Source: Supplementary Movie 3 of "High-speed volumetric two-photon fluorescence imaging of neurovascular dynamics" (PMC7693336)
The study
The authors use two-photon microscopy with an axially elongated (Bessel) focus, so that each 2D scan gives a projected view of a volume, to film blood vessels in the cortex of awake, head-fixed mice through a cranial window over left V1.

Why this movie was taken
To record vessels and the pupil together in a quietly awake mouse under fixed lighting; pupil diameter is used as a readout of arousal. Blood plasma is labelled with injected Texas Red-dextran (grey); blood cells are unlabelled. The mouse's genotype is not stated for this movie. Main view: 1.4 mm x 1.4 mm x 0.1 mm volume, 0-100 µm below the top of the dura, scale bar 200 µm. Left insets, top to bottom: infrared video of the ipsilateral eye (bright spot is the illuminator's reflection; bar 1 mm), then zooms of boxes 1 and 2 (bar 50 µm). The paper calls ROI 1 a surface artery and ROI 2 a dural arteriole; the movie's boxes are probably those vessels. Recorded at 15 Hz, shown as 15-frame averages; clock 0 to 598 s.

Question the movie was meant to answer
Do vessel widths or brightness change over time, and is there any relation to pupil size or between the two boxed vessels?

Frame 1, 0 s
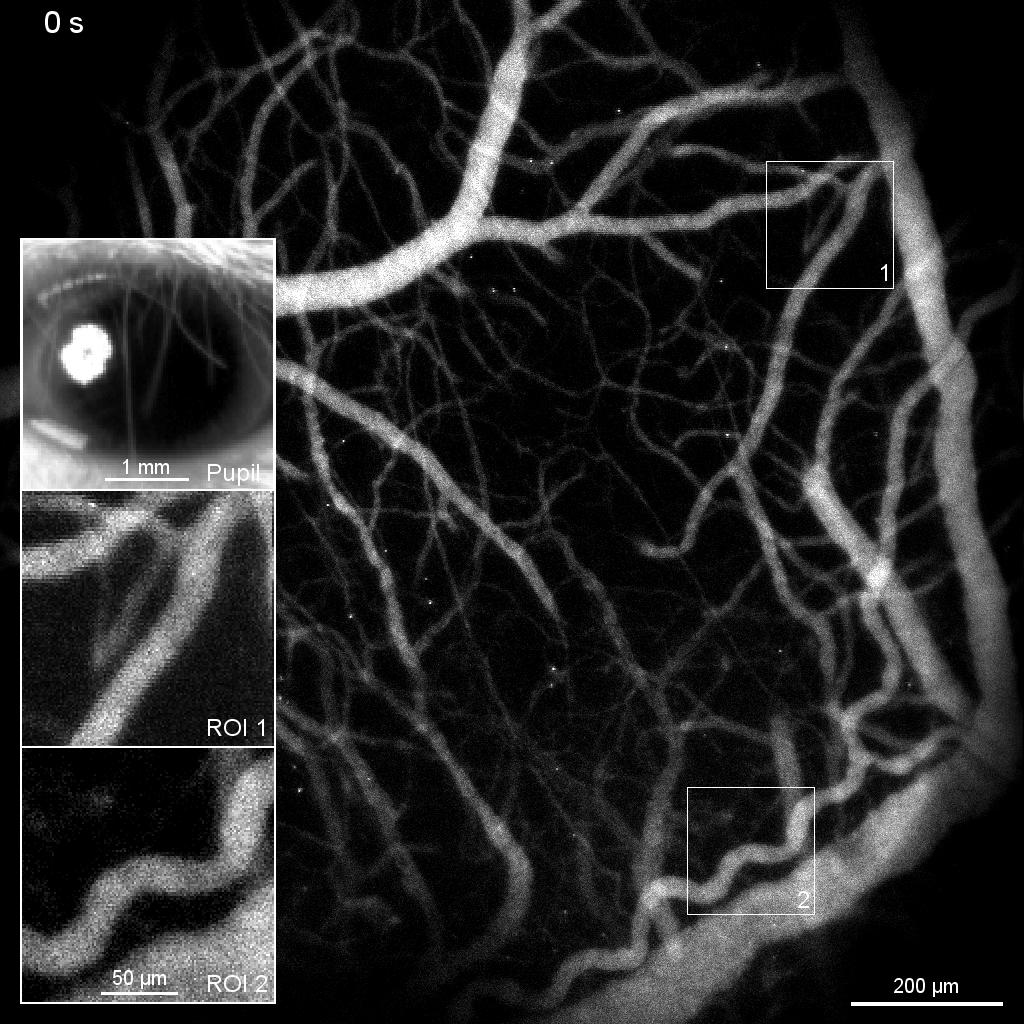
The Texas Red-dextran fills the plasma of two overlapping circulations: the pial arteries, veins and upper capillaries that serve the cortex, and the vessels of the dura above it. Smooth muscle around the arteries sets their calibre. In the cortex it generally relaxes when local neurons and astrocytes signal demand and contracts to noradrenaline, while veins follow more passively. Dural arterioles lie outside the blood-brain barrier, are fed largely from the external carotid and receive sympathetic nerves, so the two beds need not respond alike. Because pupil size tracks arousal, partly through locus coeruleus activity, the recording can test whether spontaneous arousal shifts accompany changes in either bed.

At the start, the pupil is widely dilated, about 2 mm across and filling much of the eye opening. This suggests an aroused state, although the fixed light level also sets pupil size, so later changes will tell more. Both boxed vessels are open and plasma-filled, each a little over 20 µm wide: the fairly straight surface artery (ROI 1), and the winding dural arteriole (ROI 2) beside a much broader vessel, probably a venous sinus or large dural vein. Fine capillaries are also filled. One frame gives only a baseline, and cannot show whether either artery is constricted or dilated.

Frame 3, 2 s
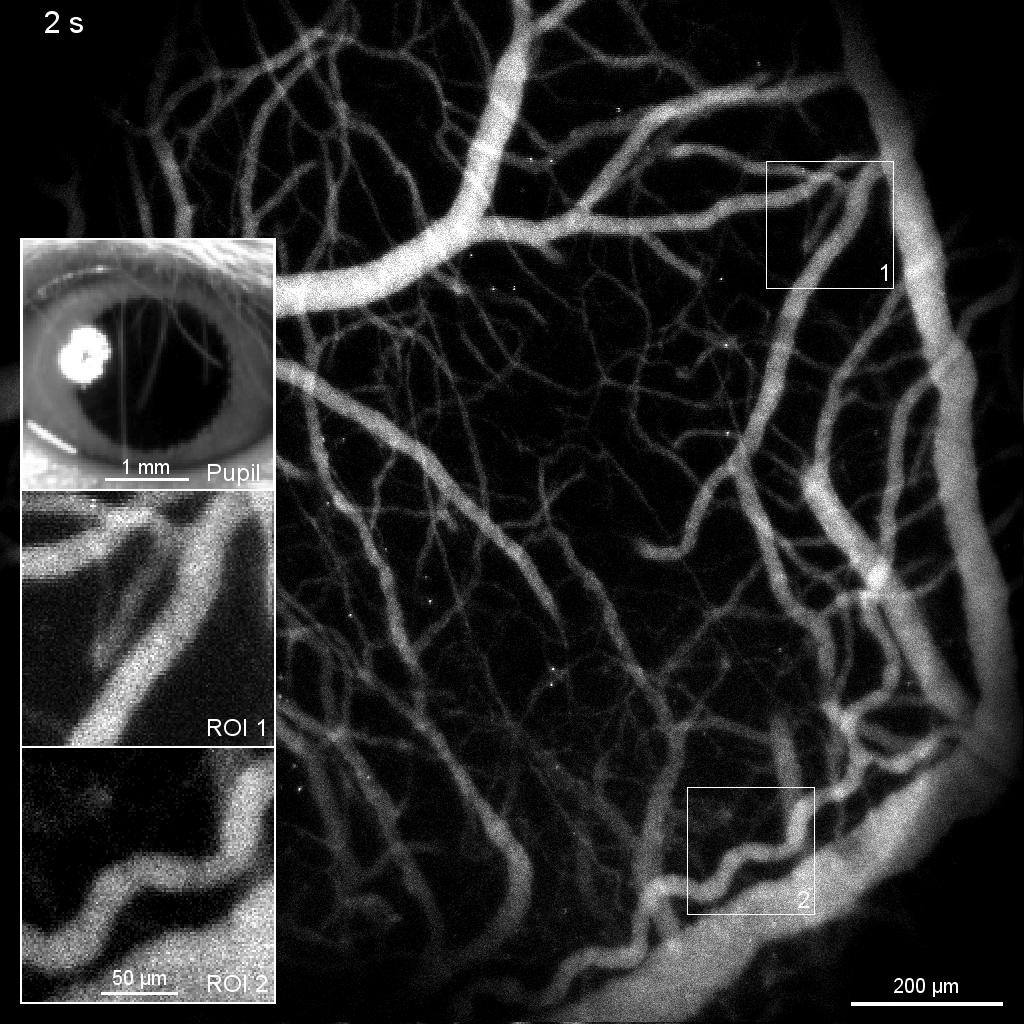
The iris sphincter constricts the pupil within the first second, and the surface artery dilates as this happens. The pupil falls from 2 mm or more at the start to about 1.75-1.8 mm at 1 s, exposing more of the iris, then is slightly wider again, near 1.85-1.9 mm, at 2 s. The blurred first margin fits a pupil already moving during that averaged second.

In mice, so fast a constriction is typical of the light reflex, in which retinal input drives parasympathetic output to the sphincter, and a partial re-dilation can follow it. Stray laser or other light at the start of recording is a possible trigger, although lighting was described as fixed. A quick fall and return of arousal could also contribute, so the wide starting pupil is weak evidence of high arousal.

The surface artery (ROI 1) widens from about 20.6 to 23.2 µm, roughly 12%, by 2 s, which is well above its frame-to-frame scatter, while a large pial vein barely changes. Relaxation of its smooth muscle is the likely cause, perhaps as the cortex responds to whatever disturbed the mouse at the start. The dural arteriole (ROI 2) does not clearly change calibre.

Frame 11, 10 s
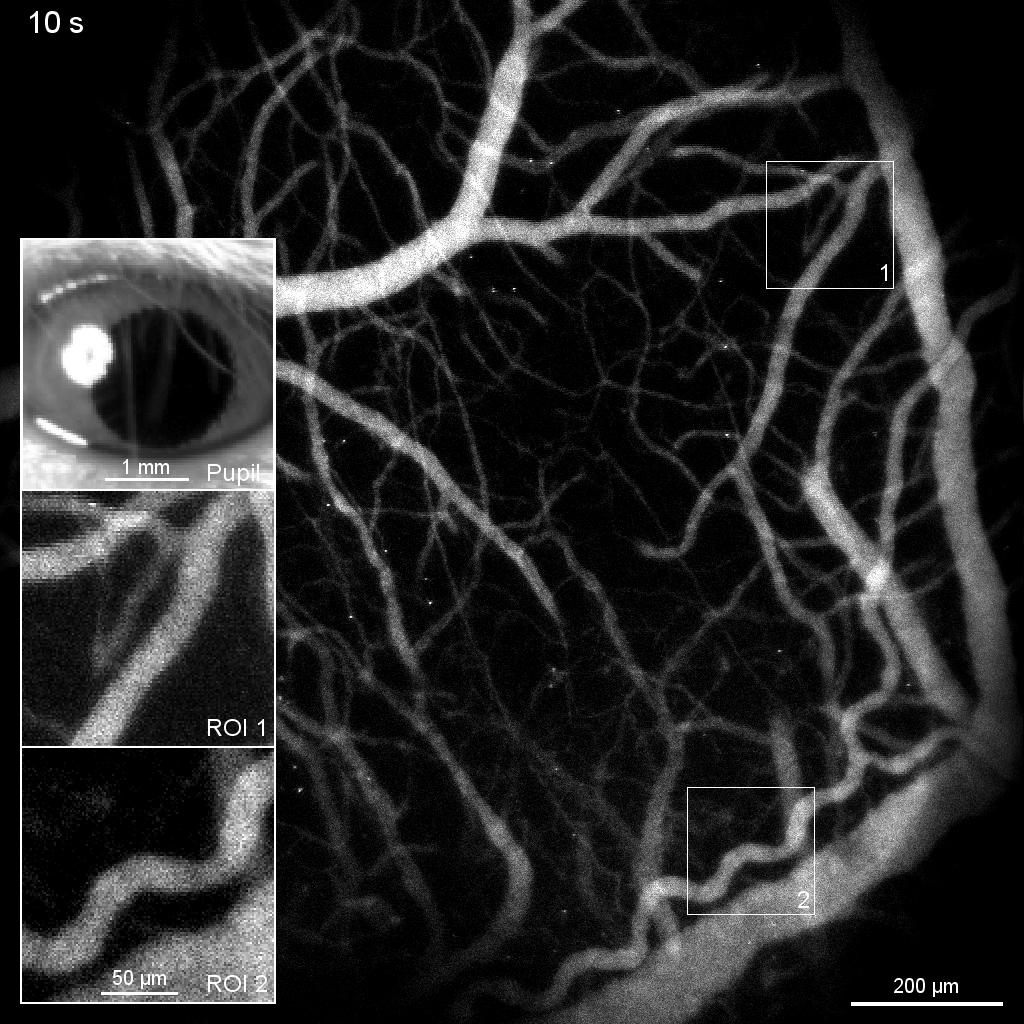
The surface artery completes a brief dilation while the iris keeps closing the pupil, now slowly and unevenly. The artery (ROI 1) peaks near 23.3 µm at 3-4 s, is still about 22 µm at 7 s, and is back to about 20.5 µm by 10 s. Its smooth muscle has therefore relaxed and regained tone within about 10 s. A similar dilation along other segments of the same artery makes local tissue movement a poor explanation.

The pupil stays near 1.9 mm, rewidens slightly around 5 s as the eye and lid move, then narrows to about 1.7 mm by 9-10 s. A light reflex could explain the fast start, but this later drift is a better fit to slowly changing arousal: less sympathetic drive to the dilator, and release of the parasympathetic sphincter pathway from inhibition. Continued light adaptation remains possible.

The dural arteriole (ROI 2) may be slightly narrower around 3-7 s and wider again by 10 s, but the difference is within its noise. The artery and pupil shrink together here, which suggests a link but is only one occurrence.

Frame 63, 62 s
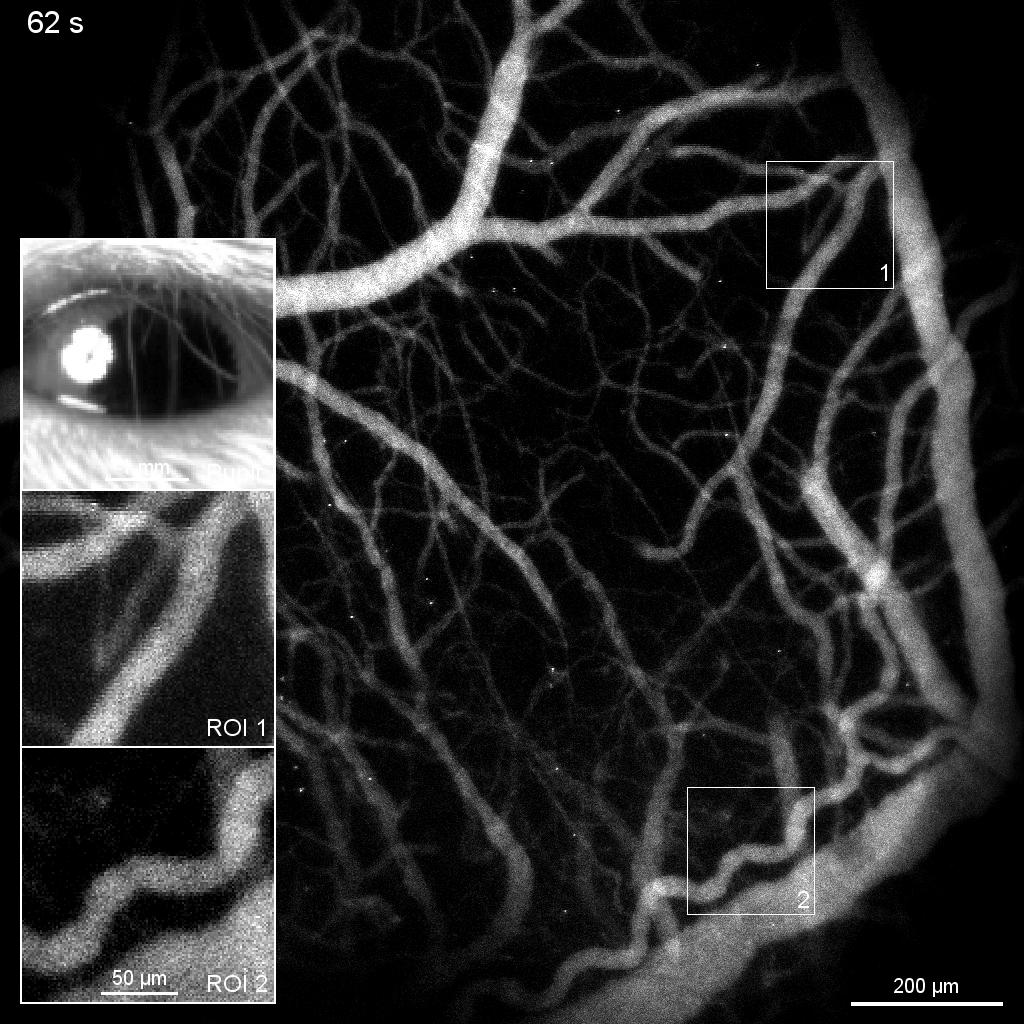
The mouse's arousal appears to dip and then recover abruptly, and both arterial beds move with it. The iris slowly closes the pupil from about 1.7 mm at 10 s to 1.5 mm by 27-36 s, then reopens it to about 1.75-1.8 mm by 40 s, as the eye shifts at 38 s, and holds it near 1.7 mm to 53 s. Continued light adaptation would not by itself reverse under fixed lighting, so this favours renewed sympathetic drive to the dilator and inhibition of the parasympathetic sphincter pathway.

The surface artery (ROI 1) dilates by about a tenth, from 20 to 22.4 µm, at 39 s and returns within about 4 s, so its smooth muscle relaxes briefly as the mouse stirs. The dural arteriole (ROI 2) does the reverse and more slowly: it widens from about 22 to 24 µm while the pupil is smallest, at 25-33 s, and is back near 21.5 µm by 40-44 s. Lower sympathetic tone during the quiet spell could explain both its relaxation and the small pupil.

At 61-62 s the lids partly close, mainly as the lower lid rises, and the surface artery widens slightly again. The pupil still spans about 1.7 mm between the lids, so a squint or facial movement fits better than drowsiness, although its full diameter is now hidden.

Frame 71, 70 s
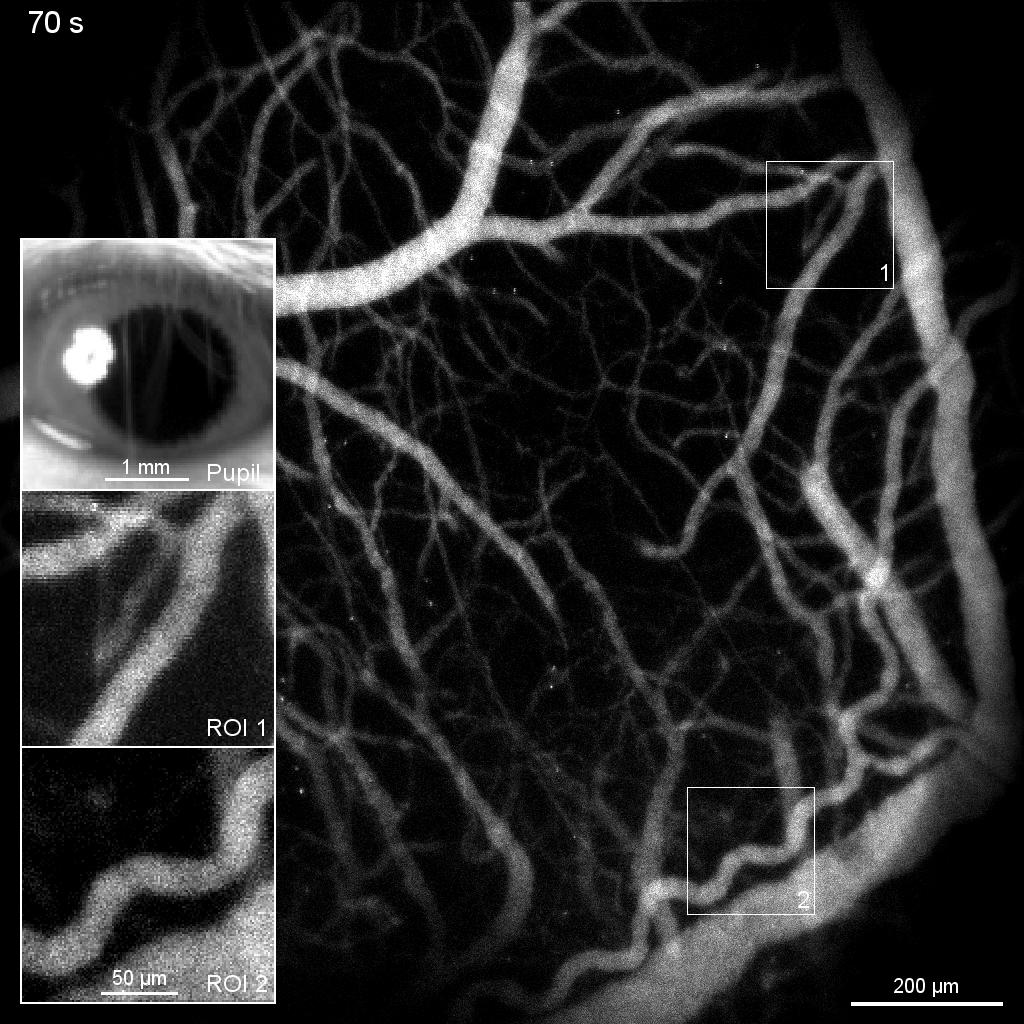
The mouse ends a long squint with no surge of arousal showing in the pupil beneath it. The lids stay partly closed for about 7 s, with the lower lid easing down, then open within about a second by 70 s. That is far too long for a blink, which in mice lasts a fraction of a second. Sustained tone in the eyelid-closing muscle, the orbicularis oculi, followed by its release is the likely cause, perhaps as part of a facial movement.

The reopened eye shows the whole round pupil, still about 1.7 mm across. This supports the earlier reading that the squint was not drowsiness.

The surface artery (ROI 1) loses the slight dilation it had as the lids closed, falling from about 21.7 to 20.1 µm by 66-69 s, and is just starting to widen again, to 21 µm, as the lids open at 70 s. The dural arteriole (ROI 2) briefly widens to about 24 µm at 63-65 s and returns near 22 µm. Both changes are small, but the artery's course suggests that its smooth muscle relaxes around the starts and ends of facial movement, rather than throughout the squint.

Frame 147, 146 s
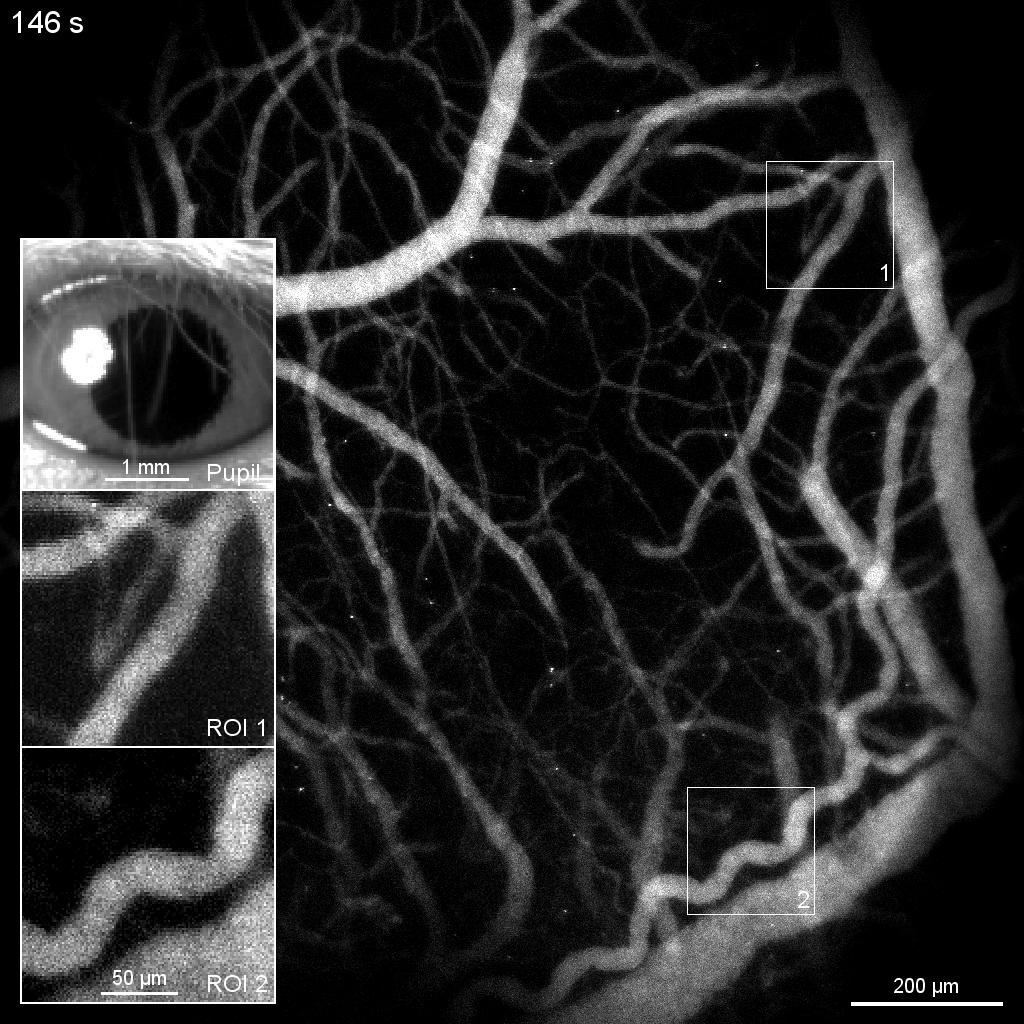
The surface artery dilates strongly as the squint ends, and a pupil dilation follows more slowly. ROI 1 widens from about 20 to almost 25 µm, roughly 20%, within 2 s of the lids opening, peaks at 72 s and is back near 20 µm by 77 s. Smooth-muscle relaxation is the likely cause: in other work even short whisker movements dilate mouse pial arteries (PMC8802326), and a facial movement has just ended here. The other segments of this artery widen with it, while large pial veins change by only a few percent.

The iris opens the pupil from about 1.7 mm at 70 s to 1.85-1.9 mm by 72-75 s and 2.0 mm by 83 s, then closes it to about 1.7 mm by 95-100 s and holds it near there through 146 s. Sympathetic drive to the dilator, with inhibition of the parasympathetic sphincter pathway, is the likely cause. The artery stays near 21 µm at the pupil's 83 s peak, so it responds to the start of the episode and not to pupil size as such.

The dural arteriole (ROI 2) fluctuates by about a tenth around 22.5 µm without clear constriction in this episode, then relaxes to about 25 µm by 144-146 s, its widest so far, while the pupil is small and steady.

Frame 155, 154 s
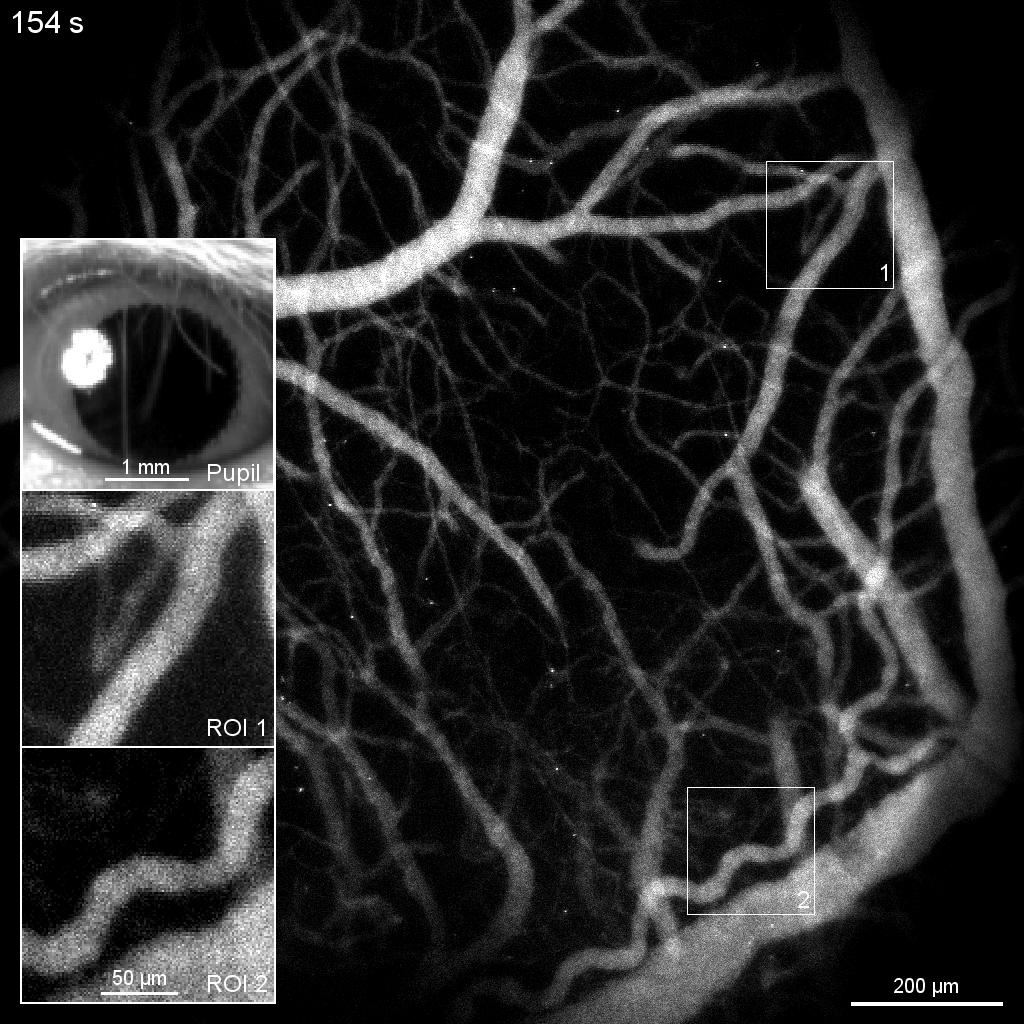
The mouse has probably entered a sharper arousal episode, and the two arterial beds respond in opposite directions. From about 150 s, when the eye briefly blurs with movement, the iris opens the pupil from 1.7 mm to almost 2.0 mm by 153 s, then holds it there. The dural arteriole (ROI 2) narrows along its winding course over the same few seconds, from about 25 to 21 µm or roughly 15-20%, and is still narrow at 154 s.

Active contraction of its smooth muscle is the likely cause. Sympathetic neurons of the superior cervical ganglion are known to supply both the iris dilator and dural arteries, so a shared noradrenergic drive could explain the near-coincidence. Tissue movement is a weaker explanation, because the narrowing lasts and runs the length of the vessel.

The surface artery (ROI 1) dilates instead, from about 21 to 24.5 µm (17%) at 153 s, and is only just starting to narrow at 154 s. Its smooth muscle probably relaxes as cortical activity rises with the movement. Opposite changes in neighbouring vessels cannot come from a shared shift in focus. One episode suggests coupling to arousal but does not establish it.

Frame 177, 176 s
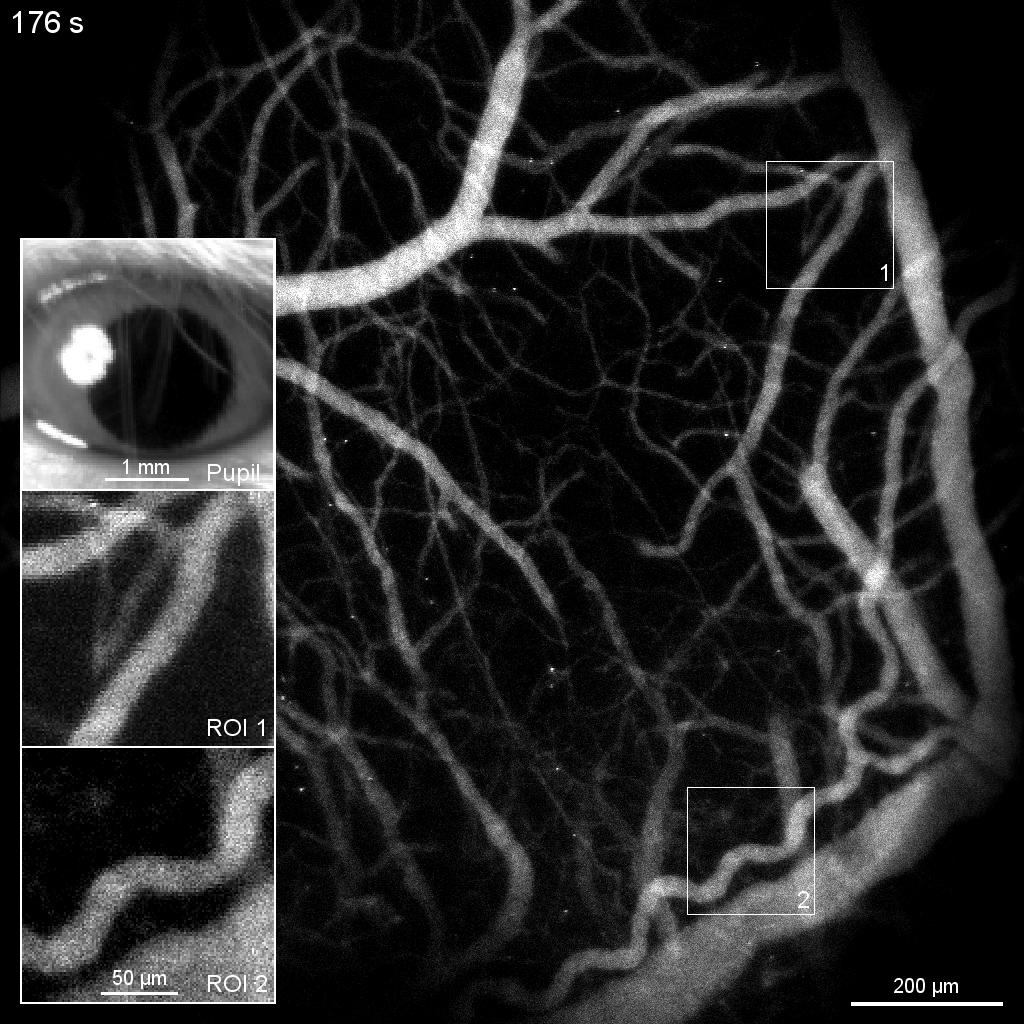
The arousal episode peaks and then fades, and the two arterial beds differ in timing as well as direction. The iris holds the pupil near 2.0 mm, reaching almost 2.1 mm around 165 s, then lets it fall to about 1.85 mm by 172 s and 1.7 mm by 176 s. This fits sympathetic drive to the dilator ebbing while the parasympathetic sphincter regains control.

The surface artery (ROI 1) is back near 21 µm by 158-163 s, although the pupil is still wide. It then dilates a second time, to about 24 µm (14%) at 164-166 s, as the pupil peaks and the eye moves slightly, and returns to 21 µm by 169 s. Each dilation lasts only a few seconds, which fits brief bursts of cortical activity better than a sustained state.

The dural arteriole (ROI 2) contracts further, to about 20 µm at 158-166 s, and recovers only to about 21.5 µm by 176 s, when the pupil is small again. Its contraction therefore outlasts the pupil response, perhaps through slow relaxation of its smooth muscle or lingering noradrenaline. In other work, locomotion dilates mouse pial arteries while most dural vessels constrict (PMC4181491); locomotion itself is not visible here.

